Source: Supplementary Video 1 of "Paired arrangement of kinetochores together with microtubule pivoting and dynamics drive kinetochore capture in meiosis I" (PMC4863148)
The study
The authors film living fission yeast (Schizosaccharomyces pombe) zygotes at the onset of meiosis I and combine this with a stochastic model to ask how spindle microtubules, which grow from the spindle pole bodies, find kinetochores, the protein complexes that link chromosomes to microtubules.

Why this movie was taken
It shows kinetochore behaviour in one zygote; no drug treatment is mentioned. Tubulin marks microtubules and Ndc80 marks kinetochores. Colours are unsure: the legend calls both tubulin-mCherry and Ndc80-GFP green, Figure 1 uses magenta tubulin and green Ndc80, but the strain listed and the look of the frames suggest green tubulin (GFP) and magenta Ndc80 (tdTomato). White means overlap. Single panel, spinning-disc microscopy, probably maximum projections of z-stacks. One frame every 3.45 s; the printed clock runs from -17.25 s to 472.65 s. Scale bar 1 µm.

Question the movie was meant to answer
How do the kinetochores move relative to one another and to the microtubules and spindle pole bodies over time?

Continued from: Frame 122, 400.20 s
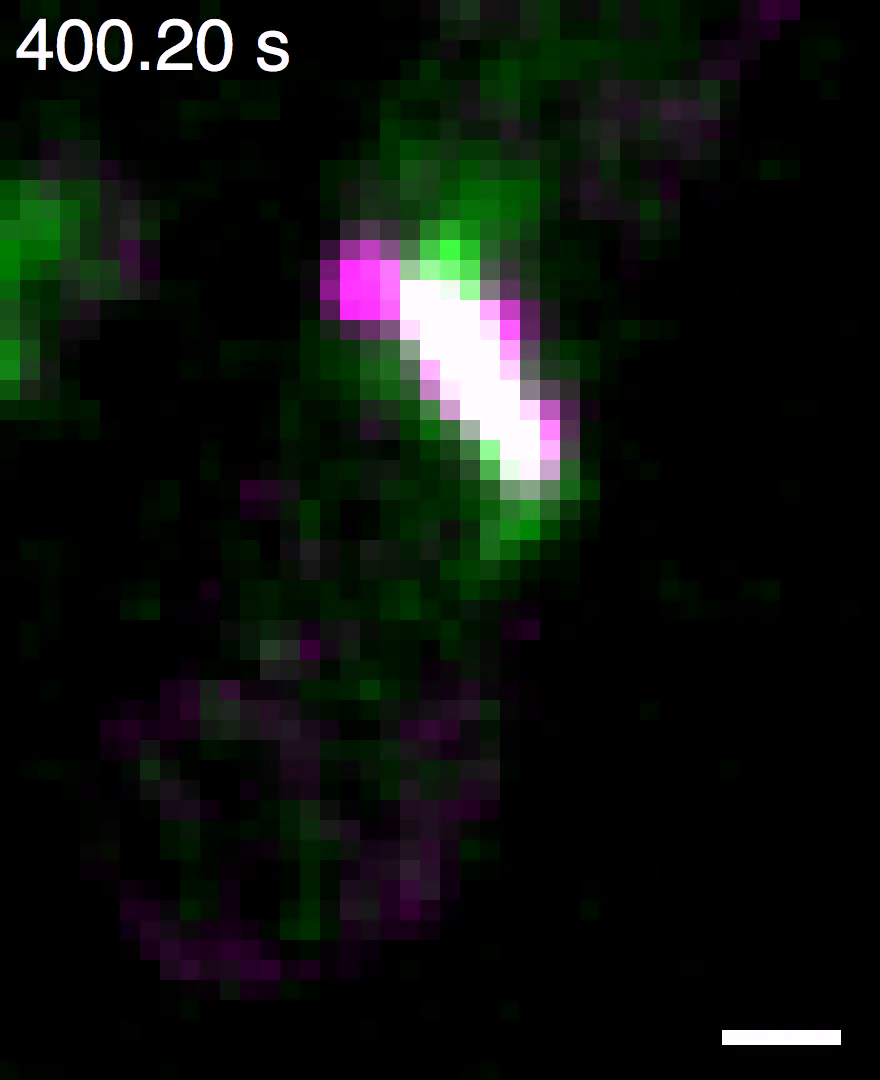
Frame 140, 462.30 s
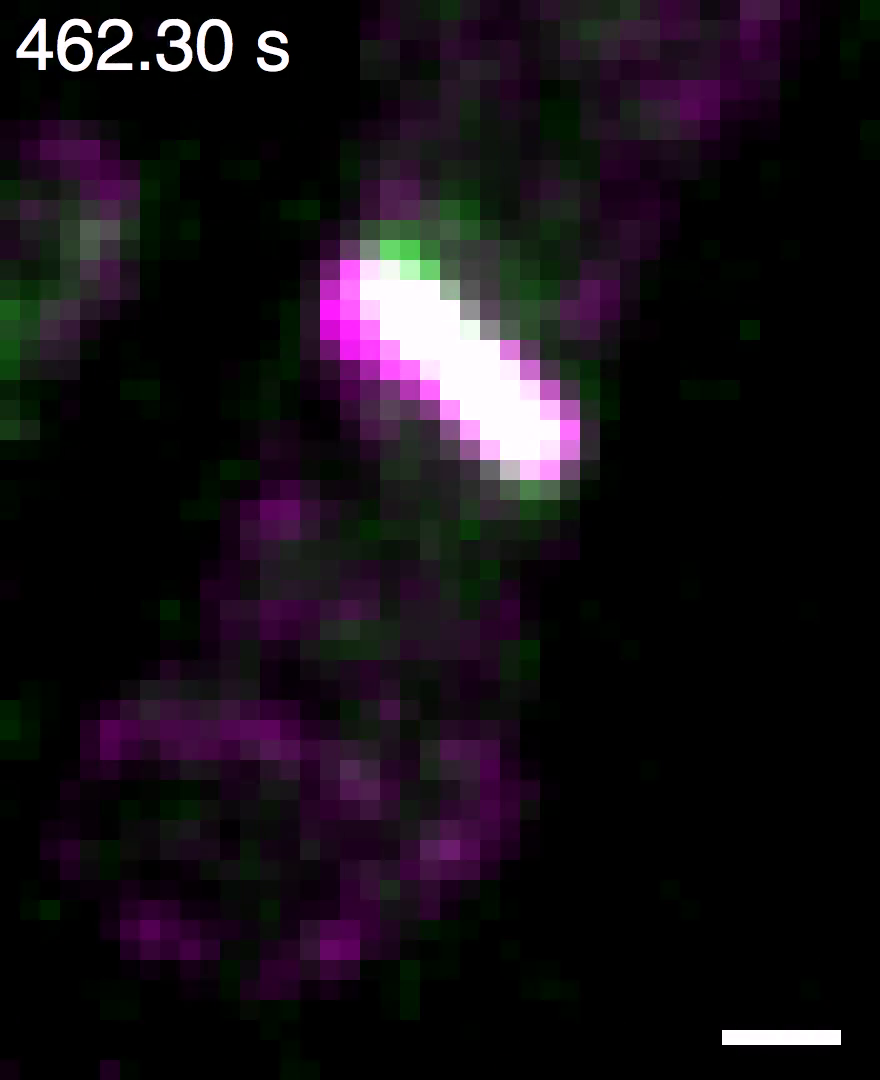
The array has probably taken in its last outlying kinetochore, leaving no Ndc80 spot separate from it. The middle cluster's outer kinetochore first shifts about 0.5 µm along the array's flank between 410.55 and 420.90 s, still with little tubulin overlap. The array then pivots by 10–15°, mostly between 431.25 and 441.60 s, bringing its near end onto the kinetochore. Overlap spreads across the Ndc80 spot by 451.95 s and persists at 462.30 s, with Ndc80 still skewed to that side. Capture at short range is now likely; a microtubule joining the two may have swung the array over, but chance pivoting would look similar.

The other kinetochores gather centrally by 431.25 s, leaving tubulin-rich tips at both ends, then spread back along the array. Tubulin's full extent stays near 2.2–2.5 µm, so this is again mainly kinetochore redistribution. Tubulin tips beyond both ends support a short bipolar spindle, with its kinetochores not yet stably positioned, although Ndc80 cannot show whether homologues are correctly bi-oriented.

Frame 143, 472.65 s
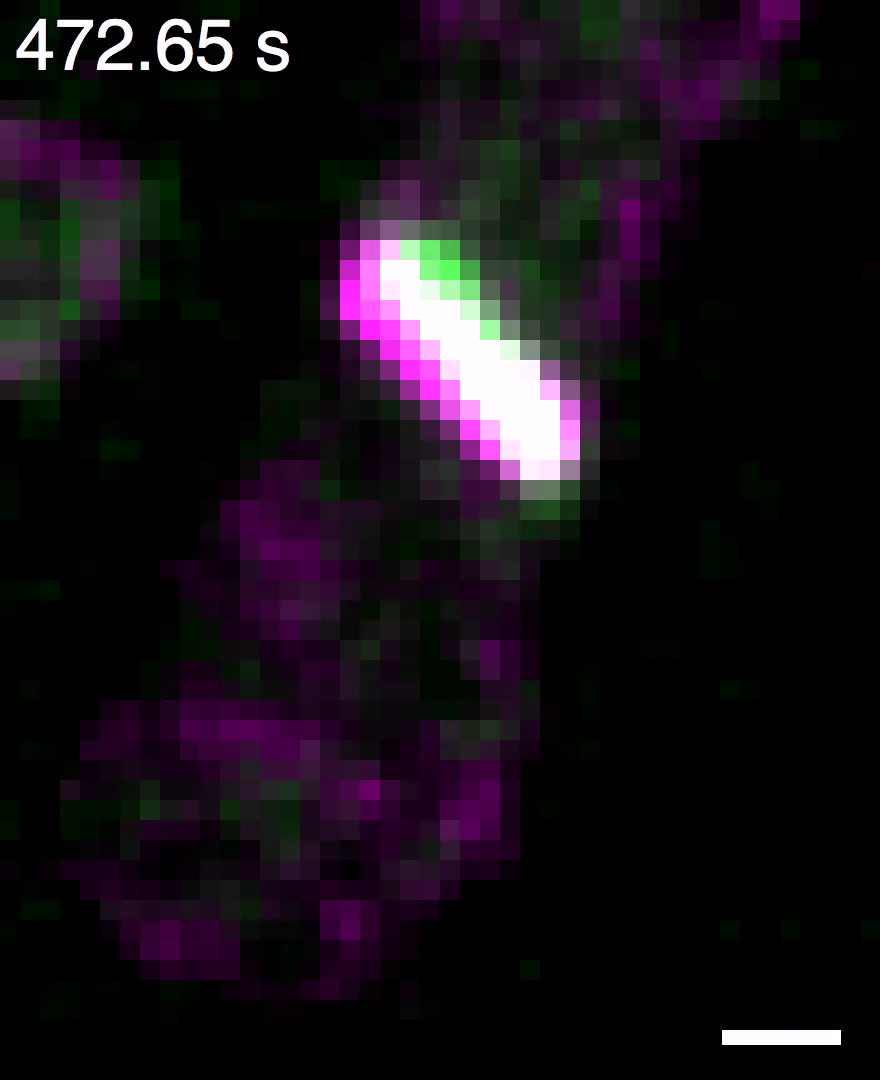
The array keeps all its kinetochores over this last 10 s, and no Ndc80 spot separates again. This modestly strengthens the case that the middle cluster's outer kinetochore has been captured, although so short a hold cannot exclude simple overlap in projection. Ndc80 remains skewed to its side of the near end. By 472.65 s the skew continues along that flank, while tubulin shows more clearly along the opposite flank. Kinetochores may lie around the microtubule bundle rather than within it, but slight sideways motion between the two channel exposures could give a similar offset.

The array stays close to its earlier length and orientation, as a short bipolar spindle would, though its poles were never resolved. Dispersed kinetochores have therefore been gathered in about eight minutes through repeated microtubule search, reversible poleward movement and probable dragging by linked chromatin. The movie ends before stable alignment, so correct homologue bi-orientation remains unshown.

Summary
At meiosis I onset, microtubules from the spindle pole bodies search the nucleus by growing, shrinking and pivoting. Kinetochores they catch move poleward. At -17.25 s, three Ndc80 clusters lay about 1–2 µm from one tubulin mass. The nearest was drawn in by 10.35 s at roughly 4 µm/min, probably sliding along microtubules. The distant pair had brief possible contacts around 70–80 s. One member then moved in from about 145 to 179 s as its tubulin link shortened, which favours end-on pulling. Its partner followed, probably through linked chromatin and perhaps helped briefly by a microtubule. Both moved out again by about 221 s, the captured one still joined to the array by tubulin, before gathering by 272.55 s. The middle cluster's inner kinetochore probably joined during 96–179 s, while its outer one stayed about 0.9 µm away for minutes, despite a tubulin arm touching it around 286–293 s. From about 290 s the array elongated, and later behaved like a short bipolar spindle redistributing its kinetochores. It also pivoted by about 55° between 324 and 455 s. The last outlier overlapped it by 451.95 s, and at 472.65 s all visible Ndc80 lay along an array over 2 µm long.

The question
The movie answers this partly. Relative to the array, kinetochores move in directed runs of about 2–4 µm/min, separated by pauses and sometimes reversals (0–10.35, 144.90–179.40 and 200–272.55 s). Relative to each other, neighbours stay paired: they jostle, stretch apart when one is pulled, and close up when the other follows; at 162.15 s the distant pair is stretched. After about 360 s, kinetochores move back and forth along the array. Movement relative to each spindle pole body is not answered clearly: tubulin marks no resolved poles, and saturated overlap hides individual kinetochores. Projection also makes contact uncertain, and Ndc80 alone cannot identify homologues.

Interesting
1. The middle cluster's outer kinetochore stayed close to the array, yet uncaptured, from about 114 to 440 s. Chromatin tethering or poor accessibility may limit capture more than distance. The delay is clear; the cause is a guess. Tracking in 3D with labelled centromeres and nuclear envelope, across many zygotes, would test this.

2. The distant pair's trailing kinetochore came in behind its partner, then moved back out from 200 s before the partner reappeared. Chromatin linking homologues may act as a spring, letting one capture bring in two. Confidence is moderate to low, because tubulin also overlapped the trailing kinetochore at about 169–176 s, early in its approach. In other work, chiasmata coordinate homologous centromere movements on the fission yeast meiosis I spindle (PMC8061696), so recombination-deficient *rec12Δ* cells, which lack chiasmata, should show less coupled movement.

3. Long tubulin arms and side-running tubulin were still present at about 290 s, but only short tips remained after about 350 s. Tubulin may be reallocated into the spindle as searching and cytoplasmic microtubules disassemble. Confidence is low: tubulin signal jumps across the whole cell at about 41–45 s and then fades steadily, so brightness cannot be compared over time and thin microtubules could be missed late. Raw intensity measurements with bleaching controls and a spindle pole marker would test it.

